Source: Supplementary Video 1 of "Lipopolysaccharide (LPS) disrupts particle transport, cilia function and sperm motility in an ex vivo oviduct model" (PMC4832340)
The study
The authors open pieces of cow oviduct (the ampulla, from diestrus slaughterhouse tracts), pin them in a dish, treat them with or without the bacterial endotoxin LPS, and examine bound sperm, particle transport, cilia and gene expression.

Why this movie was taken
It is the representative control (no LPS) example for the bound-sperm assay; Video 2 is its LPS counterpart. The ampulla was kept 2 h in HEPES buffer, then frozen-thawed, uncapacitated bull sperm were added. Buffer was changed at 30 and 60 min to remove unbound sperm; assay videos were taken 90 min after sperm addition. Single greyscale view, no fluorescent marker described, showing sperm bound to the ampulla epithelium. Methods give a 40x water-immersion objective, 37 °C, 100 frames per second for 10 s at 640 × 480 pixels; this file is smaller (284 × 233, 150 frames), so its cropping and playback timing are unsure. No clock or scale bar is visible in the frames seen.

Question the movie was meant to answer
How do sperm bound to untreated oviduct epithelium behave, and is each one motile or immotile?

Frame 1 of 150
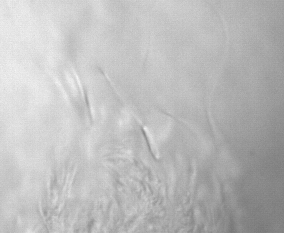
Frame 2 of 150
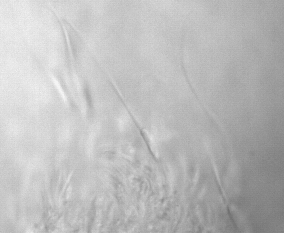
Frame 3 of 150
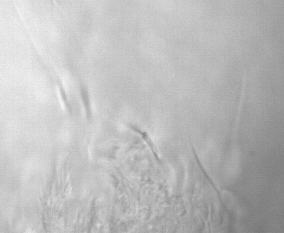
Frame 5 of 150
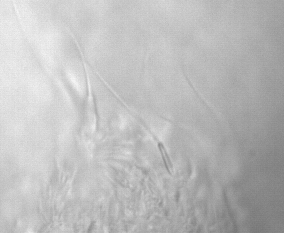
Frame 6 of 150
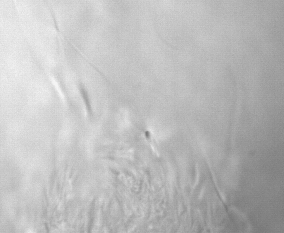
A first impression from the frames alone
Two neighbouring sperm and the cilia beneath them share an apparent rhythm, while right-flank sperm keep others. Earlier tracking gave about 4.7 frames for the central and inner left heads and about 4.8 for the ciliary patch, against about 2.9 and 3.6 frames for the right-flank tails. Inference: cilia may pace or entrain the sperm bound to them, or sperm may entrain cilia or each other. Bound sperm synchronised with host cilia would be a notable mechanical sperm-oviduct interaction. Three to five frames per cycle leaves aliasing possible.

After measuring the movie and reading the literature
Two sperm match tempo; cilia mostly do not
In one film of bull sperm stuck to cow oviduct, two neighbouring sperm rock at the same average rate, but their timing fluctuates independently and most of the cilia around them beat at other rates, so nothing here shows that one drives another.

The deciding test went against synchrony. If two sperm are locked, small speed-ups and slow-downs of one should appear in the other. Two halves of the same sperm head pass that test clearly (r about 0.9). The central and inner-left sperm do not (r between -0.13 and 0.10, no better than time-shifted data). The experiment that would prove a cause, changing the ciliary rate and watching the sperm, cannot be done with a film.

What is seen is narrower than the first reader's claim. In this one film, one pair of sperm out of ten possible pairs rocks at the same average rate: 0.2125 and 0.2120 cycles per frame, errors under 0.001. Their coherence exceeds that of all but 7 of 400 distant boxes. But five sperm rates crowded in one band give at least one such match in 20-25% of simulations, and the phase difference drifts.

The cilia do not share one beat. Only 26 of 107 small ciliated blocks lie close to the sperm rate. The mid patch changes its rate between time windows, and the mid, lower and left patches have near-chance coherence with both heads. Cilia beyond the central head's tip mainly beat at 0.26.

Some measurements favour a local link. The tuft under the inner-left head reads 0.2135, with coherence 0.66 to that head. The region beyond the central tip, despite its different main rate, carries some power that follows the central head (0.64), and the right patch gives 0.54. Overlap with moving heads and tails, or a bound sperm tugging its cilia, would explain these without pacing. I cannot separate the two.

The right-flank contrast was overstated: the 2.9-frame rhythm is close to the second harmonic of a 5.7-frame one, and the 3.6-frame line sits beside a 4.4-frame line. Video 2, the one comparable film, shows no single shared sperm-cilia rhythm. At the stated 100 frames per second, 0.21 is about 21 Hz, ordinary for these cilia, so aliasing is unlikely.

The source paper scores sperm only as motile or immotile and measures cilia separately. The nearest opened paper reports a rise in ciliary rate after sperm bind, not phase locking. Left as new would be locking itself, which is not shown. I judge chance matching most likely, weak sperm-sperm coupling possible, and pacing by cilia unlikely.

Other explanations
1. Weak sperm-sperm coupling by fluid or touching tails (about 13%). FOR: equal mean rates; parallel neighbours; the central tail sweeps over or close to the inner-left head (frames 14, 74). AGAINST: drift of 0.16-0.24 cycle and no shared jitter.
2. Optical crosstalk from the central tail (about 7% as main cause). FOR: it crosses the box. AGAINST: antiphase head-edge stripes; the head's left edge keeps coherence 0.73; real leakage should also carry the central phase jitter, which is absent.
3. Cilia pace sperm, or sperm pace cilia (about 5%). FOR: lower patch 0.2075; tuft under the inner-left head 0.2135 with coherence 0.66; in-band coherence 0.64 beyond the central tip and 0.54 in the right patch. AGAINST: dominant rate beyond the central tip is 0.26; mid, lower and left patches near chance; 81 of 107 blocks off the sperm line. Local tugging of the bound tuft stays open and would be ordinary.
4. Aliasing: unlikely. If the file runs at the stated 100 fps, 0.21 is about 21 Hz, in line with control cilia at 20.1 +/- 5.2 Hz; Video 7 cilia give a median near 0.173, about 17 Hz. The file rate is inferred.
5. Alternating frame timing, suggested by lines summing to 0.5: rejected.

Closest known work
Nearest opened: PMC7536416 (passages). Same: bovine sperm bound to ampullar cilia, imaged at 100 fps; ciliary rate rises after sperm are added; agile/lagging/immotile/hyperactivated classes. Differs: population ciliary rate; no phase or sperm-cilia frequency match in the passages read. What would be left as new is phase locking of bound sperm to cilia or each other, and my test does not find it.
PMC13031697 (opened at passages): bovine sperm bundles; flagellar synchronisation discussed, data suggest it is limited. Differs: free head-joined cells, no epithelium.
PMC4113993 (abstract only): two held Volvox cells with different own rates synchronise through fluid. Differs: alga, robust locking.
PMC10293210 (opened at passages): bovine sperm bound to cilia of spheroids; no beat-frequency comparison in those passages.
PMC7353979 (opened): bovine flagellar waveforms; search words not matched.
Recalled from memory, not found: a paper on synchronisation between bull sperm flagella; a lead only.

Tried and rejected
Phase-locking value after tuning every box to the sperm rate: rejected as evidence, because a left ciliary patch with its own peak at 0.23 also scored 0.90 and 7% of distant boxes score at least as high as inner-left. Replaced by the jitter test with a positive control. Alternating frame timing: rejected. One summary rate for the ciliary patch: rejected. Out-of-focus background has its own line (0.199 top middle, 0.21 right), with coherence 0.07 and 0.32 to the central head. Tests not possible here: a longer uncropped recording, and changing the ciliary rate.

